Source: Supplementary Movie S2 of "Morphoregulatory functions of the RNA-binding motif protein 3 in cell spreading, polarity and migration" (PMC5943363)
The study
The authors lower RBM3 with an siRNA or raise it with an EYFP-RBM3 construct in the B104 neuroblastoma cell line, replate the cells, and compare their shape and movement with those of control cells.

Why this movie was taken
It is an example of the control condition, in which cells were transfected with EGFP alone and RBM3 was not manipulated. Green is EGFP, which serves to make transfected cells visible and trackable; it does not report RBM3, and untransfected cells would not be seen. About 48 h after transfection the cells were replated onto glass coverslips coated with fibronectin (5 µg/ml) and filmed on a laser scanning confocal microscope in a chamber at 35–37 °C with 5% CO2. Single panel. The methods give one image every 5 min; no clock or scale bar is visible in the two frames supplied, and some frames of the file may be repeats.

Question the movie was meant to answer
What shapes do control cells take, and how, if at all, do they move over time?

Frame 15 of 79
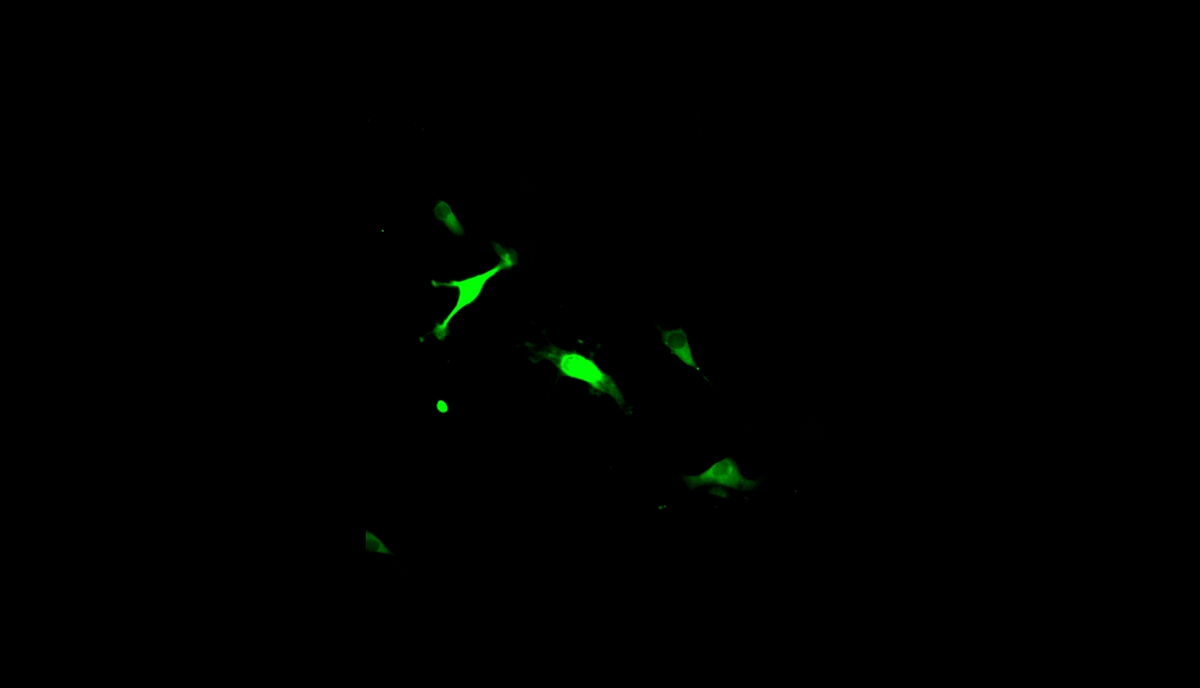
These are B104 neuroblastoma cells on fibronectin, now spread and mostly elongated about 70 min (nominal) into the recording. They began it as rounded bodies, and most flattened within roughly the first half hour, as expected when replated cells engage fibronectin through integrins. In migrating cells generally, actin polymerization pushes protrusions outward, new adhesions anchor them, and myosin contraction helps release the rear (PMC7407199). Net travel needs one end to dominate; balanced ends hold a cell in place. With RBM3 unmanipulated, these cells set the baseline for shape and movement. EGFP fills the cytoplasm, and its level probably varies with plasmid uptake and cell thickness; untransfected neighbours would be invisible.

The brightest multipolar cell sends out three processes that suggest competing adhesive ends. One ends in a small flattened fan; the apparent fan on another is largely a faint neighbour that the process has reached. The central cell has a thick body with thin, ragged lamellae at opposite poles, so it has an axis but no obvious front. Dimmer cells, whose nuclei appear as darker ovals, are more compact: one beyond the central cell is club-shaped with a fine tail that may be a retraction fibre, one near the brightest cell tapers from a blunt end, and another spreads broadly to both sides, with a faint small neighbour beneath it. The small, smooth, bright oval has stayed unspread, so it could be a dying cell or a fragment.

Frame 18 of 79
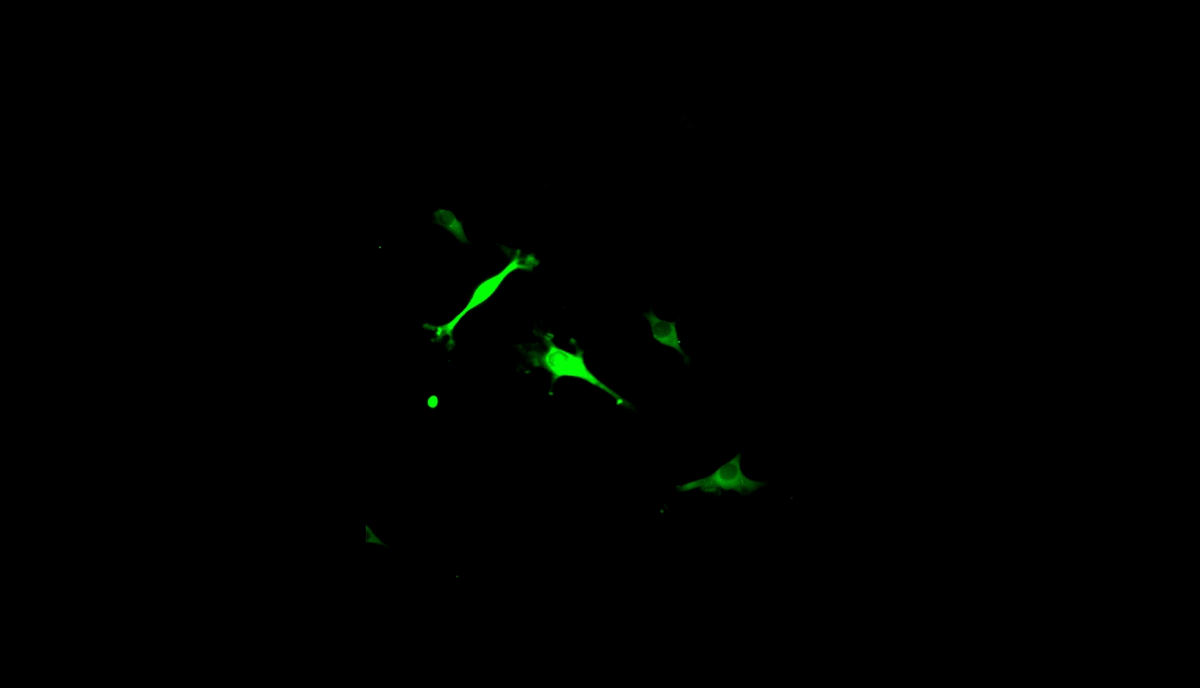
These control cells are resolving competing ends into clearer axes, and some are now travelling. Over roughly 15 min at the stated interval, the brightest cell holds its side process at first, then withdraws it almost completely within one interval and becomes a spindle. Loss of adhesion there, with actomyosin contraction, probably pulled that cytoplasm in. Its two remaining ends sprout short, finger-like lobes, so they still compete even though the body has shifted slightly.

The central cell now has a likely front. Its nucleus and body advance toward the ragged lamella while the opposite lamella narrows into a long tail whose tip barely moves, as expected if rear adhesions still hold under tension. The dimmer club-shaped cell goes further, its nucleus moving away from the tail as the tail's far end withdraws, which supports reading it as a trailing end.

The smooth oval drifts and turns without spreading, suggesting weak attachment. Whether these directions persist remains open.

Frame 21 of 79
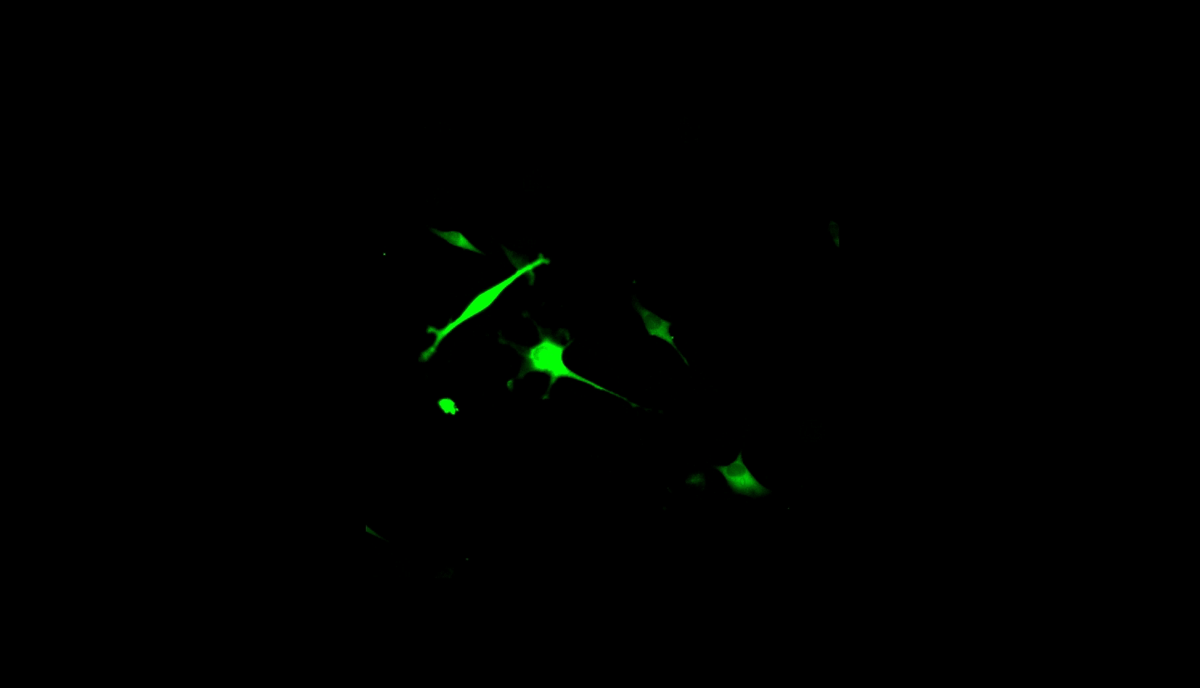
The control cells are keeping their axes, with thinning tails paying out behind moving bodies. The central cell's nucleus and body advance again, and its broad lamella breaks into separate processes, some with swollen tips, as if several small adhesive sites now explore ahead. A bright swelling slides up the tail toward the body as the far end stays out, so cytoplasm is probably drawn forward before the rear releases. The dimmer club-shaped cell persists too, but this time its tail tip holds.

The tapered cell moves toward its narrow end, sprouting fine processes from its blunt end that resolve into one tail. The broadly spread cell loses its long arm within one interval, probably through adhesion failure; the dim patch left beyond it is the faint small neighbour that the arm had been lying against. The brightest cell stretches at both ends and travels little. The faint cell under one end contributes to the apparent fan there.

The smooth oval becomes lobed, consistent with blebbing or early attachment.

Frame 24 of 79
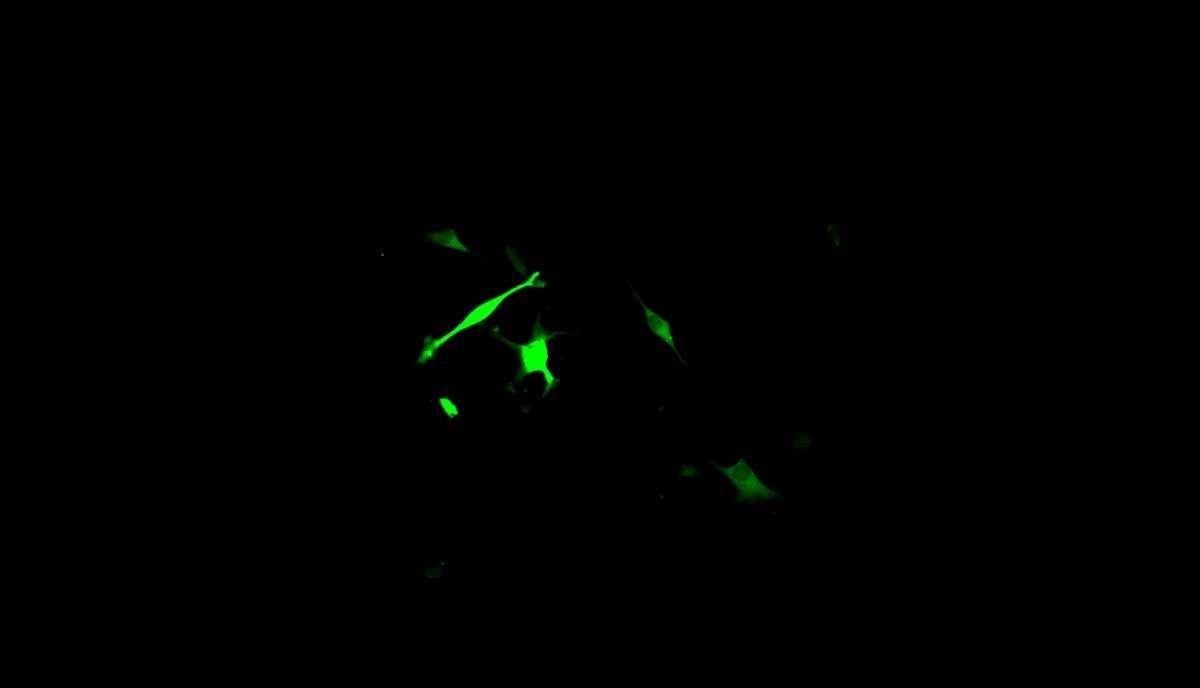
The central control cell has released its rear. Its long tail shortens by about half in one nominal 5 min interval and is gone by the next, far faster than it stretched, so adhesions probably failed under stored tension and actomyosin contraction drew it in. A faint speck persists near the old tip, possibly membrane left behind. The body gains little ground; a neighbouring process thickens, perhaps taking up cytoplasm, and the cell is multipolar again, so release alone has not produced sustained travel.

The club-shaped cell now extends a long leading process while its tail holds; its body barely moves, as expected if opposing pulls balance. The tapered cell reverses: a front widens at what had been its rear, its body shifts that way, and its former leading end thins into a tail. The broadly spread cell shifts away from its lost arm, and its faint neighbour moves the other way. A faint oval cell comes into view on its far side.

The brightest cell keeps remodelling both ends, and the faint cell beside it is now more distinct. The lobed oval elongates without spreading, which weakens the case for early attachment.

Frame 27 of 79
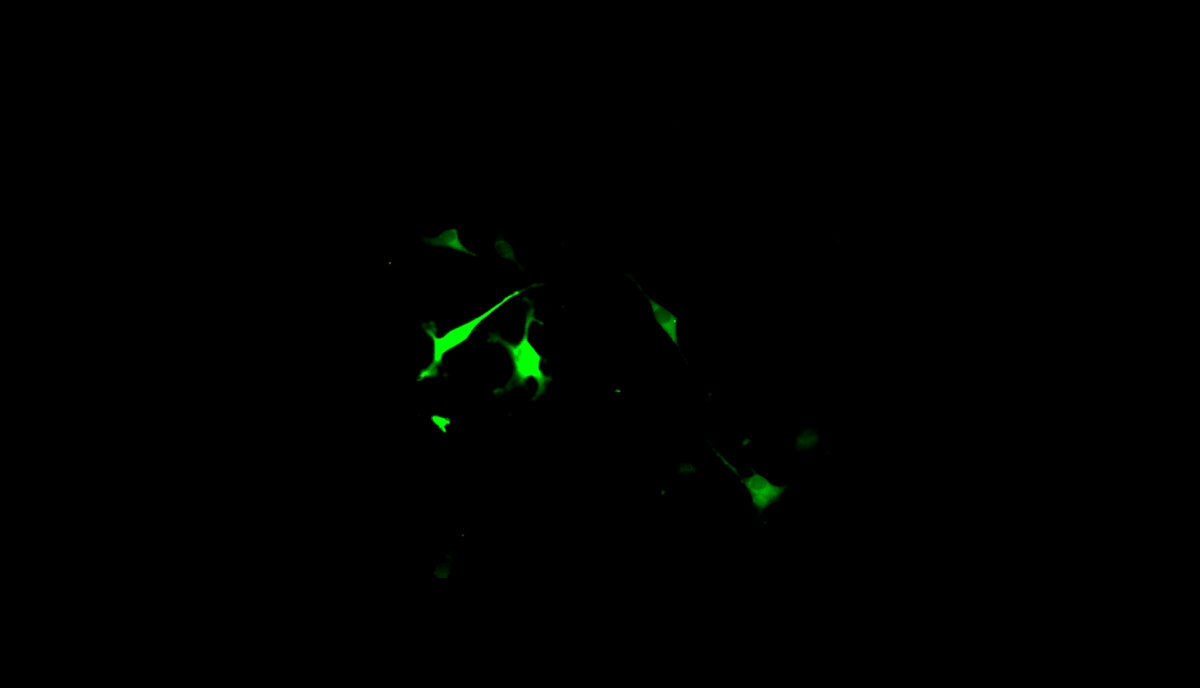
The brightest control cell has broken its symmetry. Over about 15 min at the stated interval, one end first loses its fork and thins into a tail, while the opposite end broadens and then splits into two stout branches. The body moves up to that branch point as the tail tip stays nearly in place. Adhesion and actin assembly probably now dominate at the branched front, with contraction pulling cytoplasm forward before the rear lets go.

The broadly spread cell polarizes too: its nucleus and body move off, most clearly in the later intervals, and its remaining arm is drawn into a thin, beaded tail. The faint neighbour glides away from the brightest cell trailing its own tail, so it is an independent cell.

Polarity does not guarantee travel. The tapered cell stalls soon after reversing, and the club-shaped cell barely shifts as both its processes thin. The central cell withdraws a fine side process and lengthens a forked one, but its several anchored processes probably limit its travel. The unspread oval only drifts and changes outline.

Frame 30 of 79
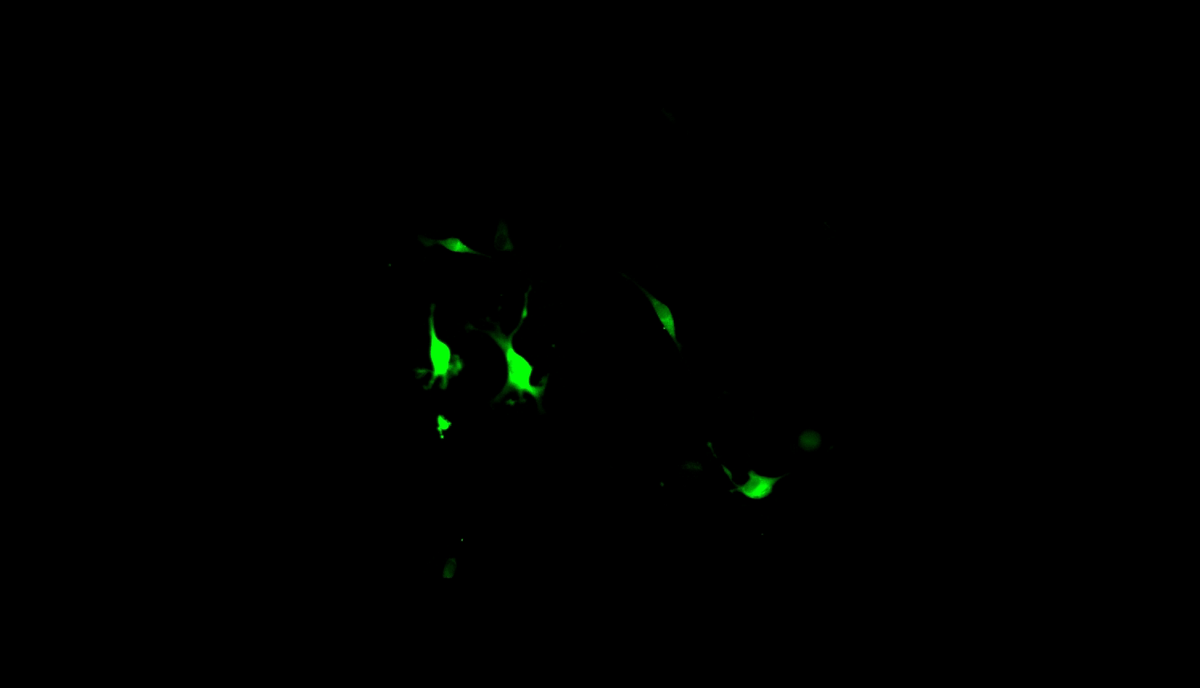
The brightest control cell completes the release its stretched tail was set up for, then turns. Most of the tail recoils within one nominal 5 min interval and by the next is a bulge on the body, so rear adhesions probably failed and stored tension with actomyosin contraction pulled the cytoplasm in. Its branched front then resolves: one branch thins into a new tail while the other end spreads several ragged lobes. Competing front branches can therefore redirect a cell by letting the loser become its rear.

The central cell shifts toward its broader lamellae, and the opposite process thins and beads as its tip holds, probably restoring a front–rear axis. The faint neighbour also draws in its tail. The faint oval cell beyond the broadly spread cell brightens and becomes almost circular, as cells do when they detach or enter mitosis.

Elsewhere, axes do not yield steady travel. The tapered cell's body slips back toward its lengthening tail, leaving its front joined by a narrow neck; the broadly spread cell contracts its lower edge but stays tethered; the club-shaped cell shortens one fine process. The unspread oval develops a beaded extension, suggesting blebbing or fragmentation.

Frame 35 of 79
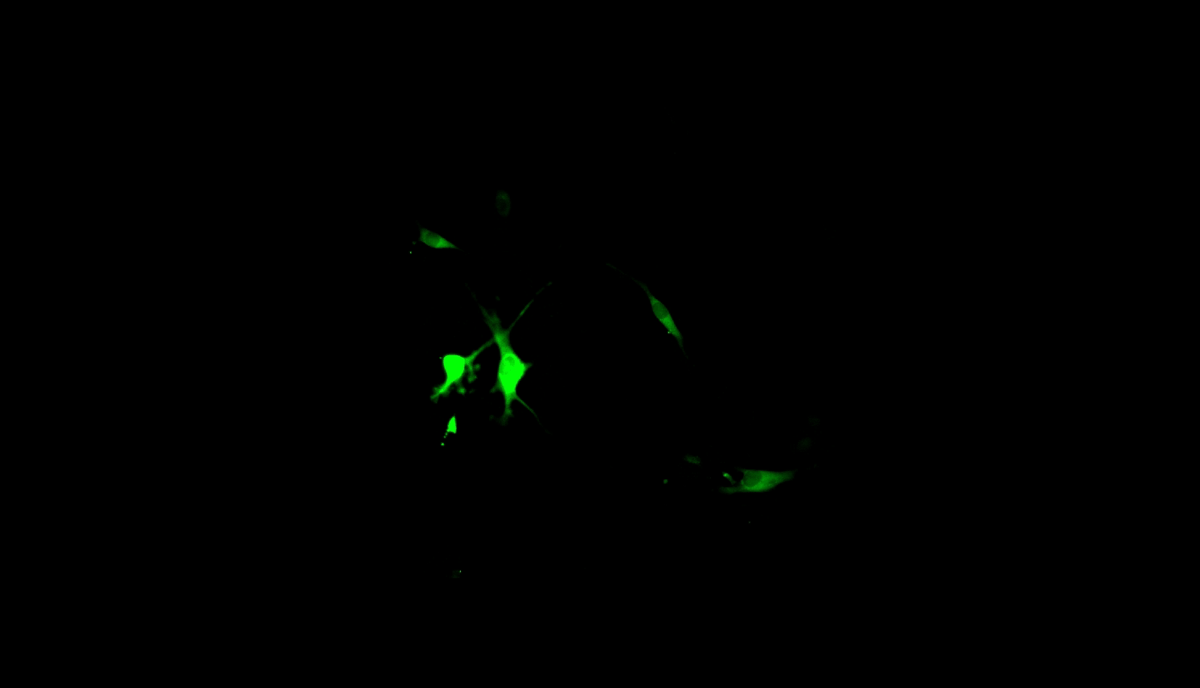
One control cell has probably divided. A faint rounded cell beyond the broadly spread cell becomes two smaller bodies within one nominal 5 min interval, as in cytokinesis; these then separate and dim, perhaps as they flatten.

The brightest cell turns again. Its tail tip holds for two intervals, then draws in over about 15 min, more gradually than its earlier recoil, while a side lobe becomes a slender process that reaches the central cell. New adhesion there probably replaces the lost anchor, but whether the membranes truly touch or adhere is unclear.

The central cell stays multipolar: its lower lamellae narrow, one into a fine straight process, while its upper processes lengthen, so the front–rear axis I inferred was not restored. The tapered cell resumes travel, its body filling its front as its tail follows, and the faint neighbour glides on. The broadly spread cell's tail retracts late as it elongates. The club-shaped cell stays balanced between anchored ends. The unspread oval trails fragments, favouring breakdown.

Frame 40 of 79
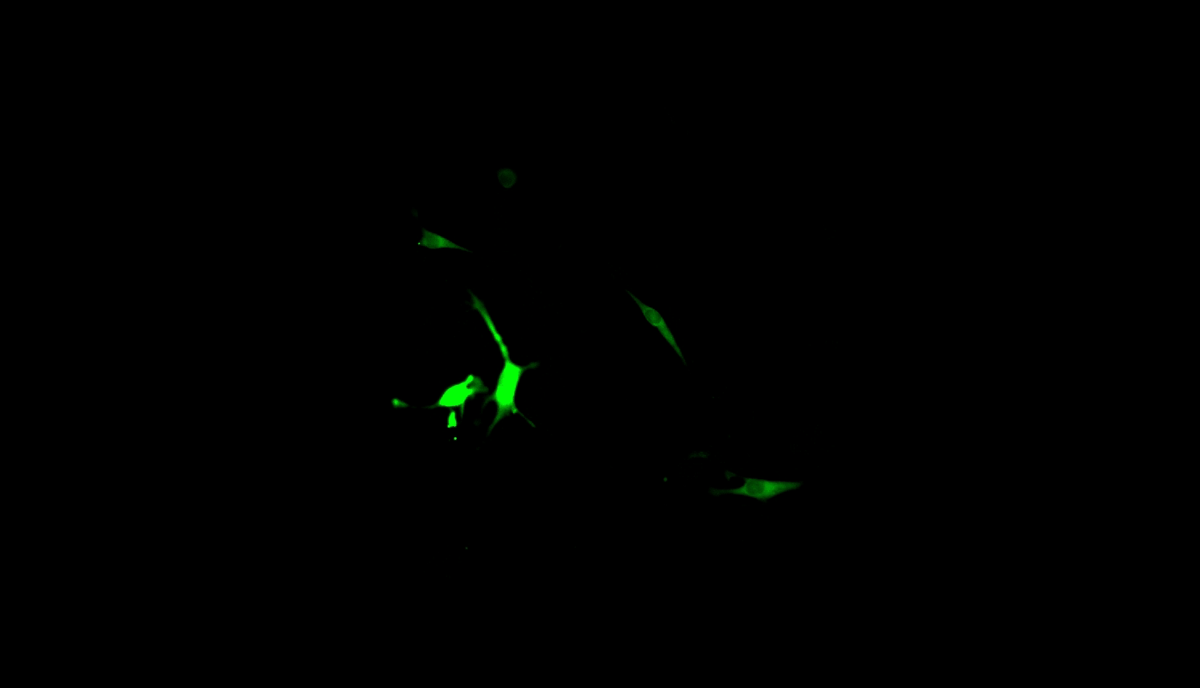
The brightest control cell has lost its grip on the central cell and reversed its axis. Its process reaches the central cell for about two nominal 5 min intervals, then detaches and shortens to a stub. The contact I took as a replacement anchor was therefore brief. Meanwhile its opposite lobe flattens, then stretches into a thread with a swollen tip, probably an adhesion holding as cytoplasm drains away. A new lamella opens beside the stub, so the front is still unsettled.

The central cell simplifies. One upper process recoils between intervals to a beaded stub that merges into the other, which narrows into a stalk as the body moves away. This front–rear axis is stronger than before, though several lower processes still compete.

The club-shaped cell's fine process shortens abruptly late on, with little body movement. The tapered cell stalls while its tail lengthens. The faint cell beyond it slows and rounds, perhaps from weaker adhesion or before division. The probable daughters fade from view, leaving their fate unknown.

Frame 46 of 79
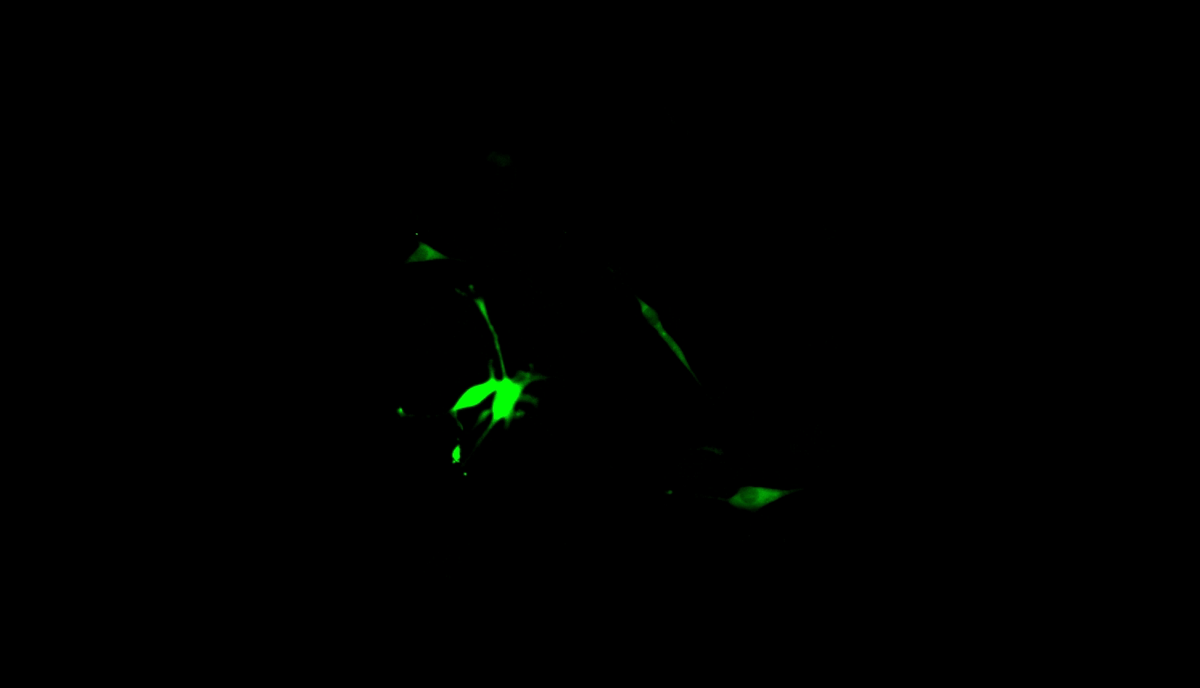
The brightest control cell has settled its front against the central cell. Its new lamella bridges the gap within about two nominal 5 min intervals; the body then fills the bridge and elongates while the opposite tail tip holds and its thread thins into beads. Adhesion at the contact probably outpulls that old anchor. The saturated EGFP hides any boundary, so overlap and close apposition look alike.

The central cell loses its fine straight process early. Its body keeps moving from the upper stalk, which narrows and sheds specks near its tip. Late on, it sprouts several lamellae away from the contact, perhaps because contact suppresses protrusion locally.

The club-shaped cell's nucleus first shifts toward one end as the other lengthens, leaving a waist; the nuclear end then draws in and the waist begins to thicken, so cytoplasm stays continuous and this is redistribution rather than division. The tapered cell advances on a redirected front, while the broadly spread cell loses a side process and becomes compact. The faint rounded cell flattens and dims without dividing, favouring respreading.

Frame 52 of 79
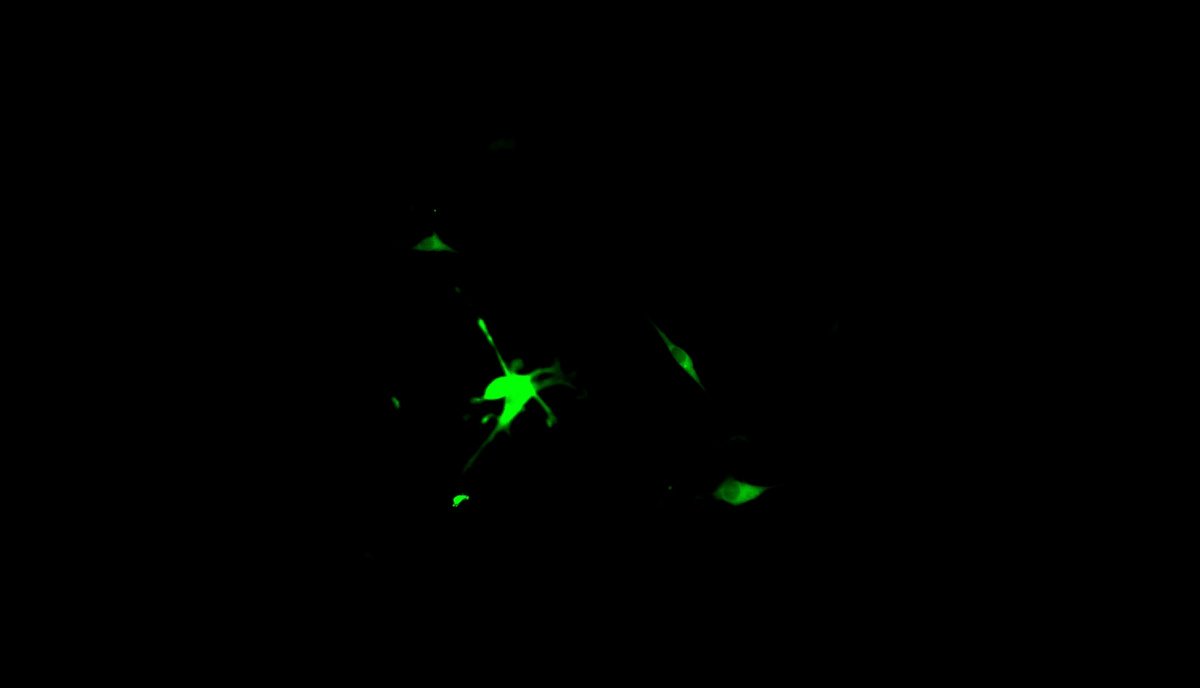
The brightest control cell loses its old anchor by breaking rather than recoiling. Within about two nominal 5 min intervals its beaded thread disappears and the swollen tip stays behind as an isolated fragment, so adhesion there probably outlasted the thinned cytoplasm. The body stays stretched meanwhile, with short processes at its rear probably providing nearer anchors. In the last interval it abruptly bunches against the central cell, as expected if those adhesions yield and contraction takes over.

The central cell's stalk shortens gradually and its tip swells, while lamellae away from the contact lengthen and branch. A process on its lower side also extends, so protrusion is not confined to one front.

The club-shaped cell's waist fills within one interval; its nucleus then moves toward the opposite end, leaving a thin tail. The broadly spread cell's body advances toward its blunter end and its tail follows. The tapered cell shifts modestly. The unspread oval drifts and crumples, still favouring breakdown.

